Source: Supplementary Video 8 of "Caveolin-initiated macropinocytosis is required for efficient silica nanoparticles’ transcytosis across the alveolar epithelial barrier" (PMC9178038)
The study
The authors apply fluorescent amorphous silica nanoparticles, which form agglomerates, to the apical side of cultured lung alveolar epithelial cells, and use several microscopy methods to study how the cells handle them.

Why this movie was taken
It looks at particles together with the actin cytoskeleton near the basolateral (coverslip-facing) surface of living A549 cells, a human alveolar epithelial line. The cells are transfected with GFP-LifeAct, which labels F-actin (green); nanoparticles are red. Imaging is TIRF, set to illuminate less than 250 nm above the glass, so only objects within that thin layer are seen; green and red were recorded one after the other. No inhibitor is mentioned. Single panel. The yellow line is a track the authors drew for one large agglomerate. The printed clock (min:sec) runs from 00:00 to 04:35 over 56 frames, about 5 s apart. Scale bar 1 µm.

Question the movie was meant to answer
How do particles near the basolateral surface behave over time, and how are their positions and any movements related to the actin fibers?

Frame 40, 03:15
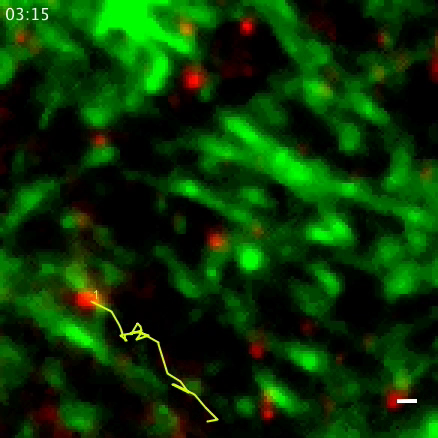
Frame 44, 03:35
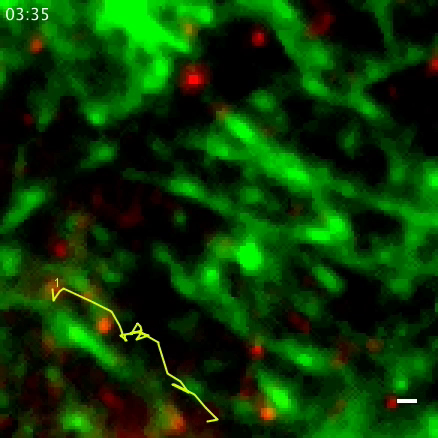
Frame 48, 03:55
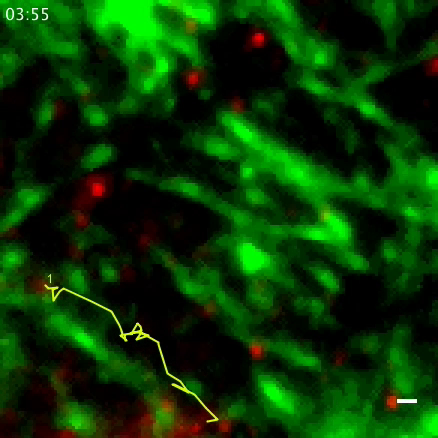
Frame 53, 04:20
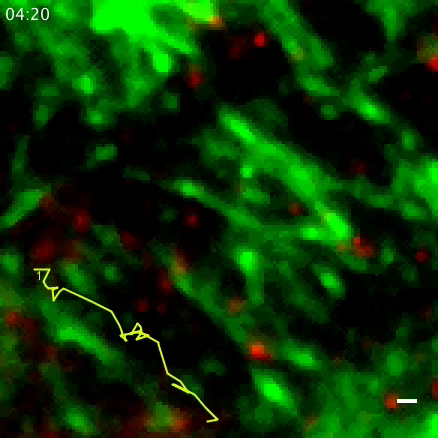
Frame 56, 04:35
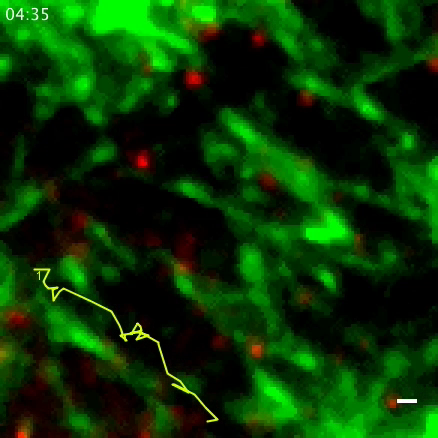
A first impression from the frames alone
A fibre becomes continuous with an already-fixed particle, then holds cargo at both ends. Seen: one particle keeps its place from the start in an actin-poor gap. From about 03:20–03:50 the former hook or V-shaped actin straightens into a continuous fibre reaching it. From 04:10 another particle signal stays at the fibre's upper end to the last frame, overlapping LifeAct, while the lower end shows one or two particles. The notes treat these as separate brief events. Known: stress fibre ends often coincide with adhesions, where microtubules and secretory carriers are delivered. Inference: the fixed particle may mark an adhesion or docking site that existed before visible actin, and completing the fibre may make both ends capture sites. Chance is a serious alternative with one fibre and 25 s of joint occupancy.

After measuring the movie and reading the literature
Actin band forms beside an already stationary particle
In one cell, an actin band closed a gap and ran just past one silica particle that had sat still all along, and other particles were near both its ends for the last half minute, but the pairing is no more than this crowded field gives by chance.

This is one event in one movie, and the test its interpretation needs came out against it. Double-end occupancy is no more than chance: 6 of 53 directions around the fixed particle, at the same distance, are also filled through the last six frames. Adhesion and microtubule labels, needed to test a docking site, do not exist here.

What is seen? A particle in an actin-poor gap keeps its place in 56 of 56 frames and has the width of an ordinary spot, so it is not a hot pixel. In 13 of 13 frames from 44 on, LifeAct bridges the gap above it: the weakest point of the link is 40-88, against 0-36 before. Red bleed-through cannot explain this, because at frame 31 the particle was as bright with almost no green under it. None of 120 random pairs gained so strong a link. The local rise is less special: 4.7% of dark points match it if any time window is allowed.

The geometry differs from the description. The band does not end on the particle. Its crest passes 0.5-0.7 µm to the upper right and runs into a bar that was there from the start, and a fainter bridge lay in the same lane around frames 14-22. Of three fixed sites, only this one shows a clear actin gain.

Cargo at the ends is weak evidence. Red stays near the upper end for the last six frames but shifts up to 0.75 µm, with earlier visits nearby. Near the fixed particle a second signal is present in 15 of 42 frames before frame 43 and 8 of 14 after; 11% of random places rise as much. The particle's own brightening began well before the band, over half of it by frame 43.

The best explanation is ordinary basal actin remodelling beside a particle stationary for another reason. It may be stuck to glass, released beneath the cell as in Fig. 5, or tethered; this is inferred and untested. A slow change in cell-glass distance may contribute.

The paper's panels of this movie stop at 2:10 and its text does not mention the event. The nearest known work shows thin cortical stress fibres forming at the ventral surface, with adhesions growing at the ends afterwards; Rab6 carriers pausing near adhesions are also known. What is left is one band beside one resident particle, without a demonstrated link.

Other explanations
(a) B marks an adhesion or docking site and the completed fibre makes both ends capture sites (about 5%). For: stress fibres end on adhesions and Rab6 carriers arrive near adhesions; occupancy near B 36% to 57%. Against: neither end beats random sites or directions, second particles came to B before the fibre, the fibre does not end at B. Required paxillin and tubulin labels: cannot be run.
(b) On B's identity, not exclusive of the others: exocytosed or glass-attached particle (about 55%). For: actin-poor gap, fixed for 4.5 min; Fig. 5A-B shows particles beneath A549 cells and S5 has equally fixed ones. Against: its red doubles, as if material is added or it nears the glass. No membrane label, so untested.
(c) The basal membrane moved closer to the glass, bringing actin and particles into the layer together (about 20% as main or contributing cause). For: B's red and local green correlate (Spearman 0.57). Against: mostly a shared trend; frame-to-frame changes 0.20, p=0.15; red began rising long before green; mean field green is steady.
(d) Hot pixel, bleed-through, drift, repeated frames: excluded.

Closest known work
PMC7877910 (opened), nearest: LifeAct TIRF of thin cortical stress fibres forming from the ventral cortex, with vinculin adhesions growing at both ends afterwards. Same: a short basal bundle appearing within a movie. Different: no cargo, and adhesions follow the bundle, opposite to the proposed order. PMC6605799 (opened): secretion hotspots next to focal adhesions, RAB6- and microtubule-dependent, adhesions labelled, many cells, no nanoparticles; leaves open which comes first. PMC6070338 (opened): Rab6 carriers stall briefly near adhesions in TIRF. PMC5483015 (title and opening only): actin shell around a compartment at the basal cortex; not opened. Left as new: only that one such band formed beside one resident nanoparticle, with no shown link between them.

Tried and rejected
Hot pixel, bleed-through, drift and repeated frames: excluded. Lower-end capture: equalled at 11% of random annuli. Double-end occupancy: equalled in 6 of 53 directions around B for the last six frames, 3 of 51 around (81,221), 0 of 24 around (391,403); runs of six at some time in 13, 18 and 1. Frame-to-frame red/green coupling at B: not significant. General rule that actin reaches fixed particles: clear at 1 of 3; with free choice of window the best rises are 30.5 (B), 23.0 and 25.0. The first combined script timed out without output and was rerun. Supplement images could not be shown.

